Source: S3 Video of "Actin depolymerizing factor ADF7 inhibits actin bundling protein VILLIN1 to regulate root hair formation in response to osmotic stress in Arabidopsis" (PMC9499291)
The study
The authors work with Arabidopsis thaliana seedlings and ask how two actin-binding proteins, ADF7 and VILLIN1 (VLN1), act on actin filaments in root cells, and how this relates to root hair formation and osmotic stress. They compare wild type with mutant and overexpressing lines.

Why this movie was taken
It is one of a set following single actin filaments in living epidermal cells of the root apex (elongation zone). This one is wild type (Col-0); no drug or stress is mentioned for it. Actin filaments are labelled with fABD2-GFP (green); the authors take fainter filaments to be single filaments and brighter cables to be bundles. Single panel, laser scanning confocal, 100x oil objective, 0.5 µm slice, one image every 3 s; the printed clock runs from 384 s to 393 s over 4 frames. The coloured dots are not part of the fluorescence: they appear to be added by the authors to mark the filament being followed, and their colours are not explained in the text. The white bar is probably 10 µm (from the legend of the related figure; not stated for the movie).

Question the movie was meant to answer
What happens to the marked actin filament over these few seconds in a wild-type root cell?

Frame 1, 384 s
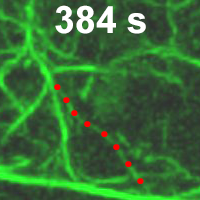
Cortical actin in this root epidermal cell is an interlinked network of long-lived bundles and short-lived single filaments, which guides organelle and vesicle traffic as the cell elongates. In other plant cells, single filaments grow fast at their barbed ends, often from the sides of existing filaments or bundles, and are then mostly dismantled by severing within tens of seconds. ADF proteins generally sever filaments and speed subunit loss, whereas villins such as VLN1 bundle and stabilise them. Following one filament in wild type gives the baseline for judging what losing or overproducing either protein does.

At this moment both populations are present: fABD2-GFP decorates a heavy cable along one side of the region and branching thinner bundles, with fainter strands between them. The marked filament is one of these dim strands, probably a single filament, and it spans an actin-poor area from beside a branching bundle to a weaker strand near the heavy cable. It appears continuous between the dots and gently bent, so it is not under strong straightening tension. One frame cannot show whether it is growing, stable or about to be severed, nor which end is barbed; breaks, shortening or capture by a bundle in the next seconds would distinguish these fates.

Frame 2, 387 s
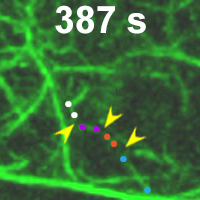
The marked filament is being severed, and parts of it are already missing. Within 3 s the single continuous strand has become four pieces, with three breaks placed by the authors' arrowheads and each fragment marked separately. The fABD2-GFP signal falls nearly to background at all three, while the fragments between them still stand out as strands, most plainly the longest one, toward the heavy cable. The gaps are about 2.3 to 3.1 µm wide (if the bar is 10 µm) and the pieces still lie nearly along one line. A cut alone leaves no gap that wide, so the missing stretches were probably cut further, lost subunits or left the slice. Breaks along its length argue against simple shortening from one end; the part nearest the branching bundle is also no longer marked, through loss or because the filament slid toward the heavy cable.

Several cuts in so short a time fit ADF/cofilin-type severing: in purified systems filaments break at the boundaries between bare and cofilin-covered segments (PMC7961102). ADF itself is unlabelled, so its role here is inferred. The main bundles persist, consistent with crosslinked actin resisting disassembly. Their steady focus and position make wholesale focal drift unlikely, but a dim filament dipping locally out of the thin slice could mimic a gap.

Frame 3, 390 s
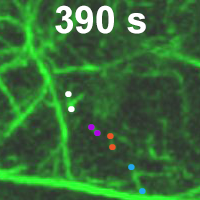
The severed filament is now coming apart, with no obvious regrowth or rejoining between its pieces. The gaps flanking the two middle fragments have widened, from about 2.5 to 4.7 µm toward the branching bundle and from 3.1 to 4.8 µm toward the heavy cable, while the gap between the two fragments is unchanged. Both middle pieces have turned by roughly 35° in the same sense, and the long piece less, so a shared local flow or drag may be moving them; the main bundles have not shifted. The pieces no longer lie on one smooth curve but are stepped, which a continuous filament dipping out of focus would not easily produce, so real severing is now the better reading.

Loss is uneven. The long fragment is about a third shorter, 6.8 to 4.6 µm, mainly because its cut end has receded while its other end stays near the heavy cable, perhaps tethered there. The middle piece nearer the branching bundle has also shortened, about 2.5 to 1.4 µm; the other has not, although the authors' dots hide much of such short pieces. The fourth fragment can no longer be told apart from a brighter short strand that now overlaps its marks, so it may be merging with it or merely crossing it. Subunit loss from new ends, further unresolved cuts, or tilting out of the slice could all contribute. ADF could promote the first two, but it is unlabelled. The heavy cable and branching bundle persist while thinner strands rearrange.

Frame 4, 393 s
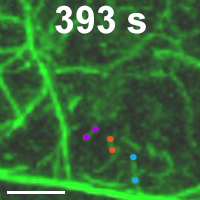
The severed filament has become loose pieces that drift and turn separately, and one has dropped out of the authors' tracking. The fragment nearest the branching bundle is no longer marked. It may have depolymerised, but the brighter short strand that overlapped it persists at its old site, so merging with that strand or leaving the slice is also possible.

The adjacent middle piece has swung through roughly a right angle and looks longer. Tilting back into the slice could explain this as well as growth, so its earlier shortening is weak evidence of subunit loss. The other middle piece has shifted by about 0.5 µm without turning or changing length, and the gap between the two has opened to about 3 µm.

The marked part of the long fragment has shortened only slightly, from about 4.6 to 4.0 µm, and both its marked ends have moved about 2 µm away from the heavy cable. A labelled strand still continues from the far mark to the cable, however. It could be the rest of the fragment or another filament, so neither the remaining length nor the loss of a tether is settled. The shift of the marked part, rather than regrowth into the gap, brings it closer to its neighbour. Cytoplasmic flow or myosin-driven motion probably carries these pieces. A faint curved strand now lies beside the stable middle piece, but rejoining cannot be established. The main bundles persist.

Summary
In this root epidermal cell, cortical actin combines persistent bundles with short-lived single filaments. In other plant cells, ADF/cofilin-type severing continually breaks up single filaments, while crosslinkers such as villins protect bundles, so the array can be remodelled without losing its main tracks.

At 384 s one dim strand, probably a single filament about 22 µm long (if the bar is 10 µm), runs from beside the branching bundle toward the heavy cable. By 387 s it has broken at three sites into four marked pieces totalling about 13 µm, separated by gaps of 2 to 3 µm, and its stretch nearest the branching bundle is no longer followed. By 390 s the longest piece has lost about a third of its length, the outer gaps have widened and both middle pieces have turned in the same sense. By 393 s one fragment is no longer tracked and the other three have moved independently, with no established rejoining. The heavy cable and branching bundle persist throughout. ADF7 and VLN1 were not imaged, so their roles here are inferred.

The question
The marked filament is severed and its pieces separate. The movie answers this partly. The 384 to 387 s pair gives the main evidence; the stepped pieces at 390 s and their separate movements by 393 s support real breaks over a continuous filament dipping out of focus. What happens to the pieces is less clear: the longest shrinks between 387 and 390 s, and at 393 s a labelled strand continues beyond its mark to the heavy cable; one middle piece shortens then looks longer; the other hardly changes; the fourth overlaps a brighter strand at 390 s and is lost from tracking at 393 s. Depolymerisation, merging and leaving the slice cannot be separated. The dots also hide fragment ends. Three breaks in 22 µm within 3 s is about 0.05 per µm per second, above the 0.008 to 0.014 reported for hypocotyl cells (PMC13280191), but this interval was chosen because the filament broke, so it is not a typical rate. In the study's *adf7-2* movie one filament of similar length stays unbroken for 51 s. That fits a role for ADF7, but one chosen filament per genotype cannot show which protein cuts.

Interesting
First, the longest piece loses roughly 2 µm in 3 s, about 0.7 µm/s or some 800 subunits. Pointed ends in hypocotyl cells shorten at about 0.2 µm/s (PMC13280191), so further severing or tilting could be involved. Yet another wild-type movie of this study shows a filament shortening from one end at a similar speed, about 5.8 to 2.0 µm in 6 s, so fast end loss cannot be excluded. Confidence is low to moderate; faster imaging in a thin evanescent field or with z-stacks would test this.

Second, neighbouring fragments turn the same way between 387 and 390 s but move differently between 390 and 393 s: the marked part of the longest moves away from the heavy cable, the stable middle piece slightly toward it, and the other swings through about a right angle. Changing local forces, perhaps from myosin or passing organelles, would explain this better than uniform flow. Confidence is low to moderate; myosin mutants and organelle co-imaging would test it.

Third, a short, brighter strand near the branching bundle apparently survives all four frames while drifting about 3 µm and shortening from about 4.6 to 3.1 µm. It may be a detached bundle, suggesting that crosslinking protects even short, mobile actin. Confidence is low, since its identity between frames is assumed; labelled VLN1 and ADF7, and the same measurement in *vln1*, would test it.

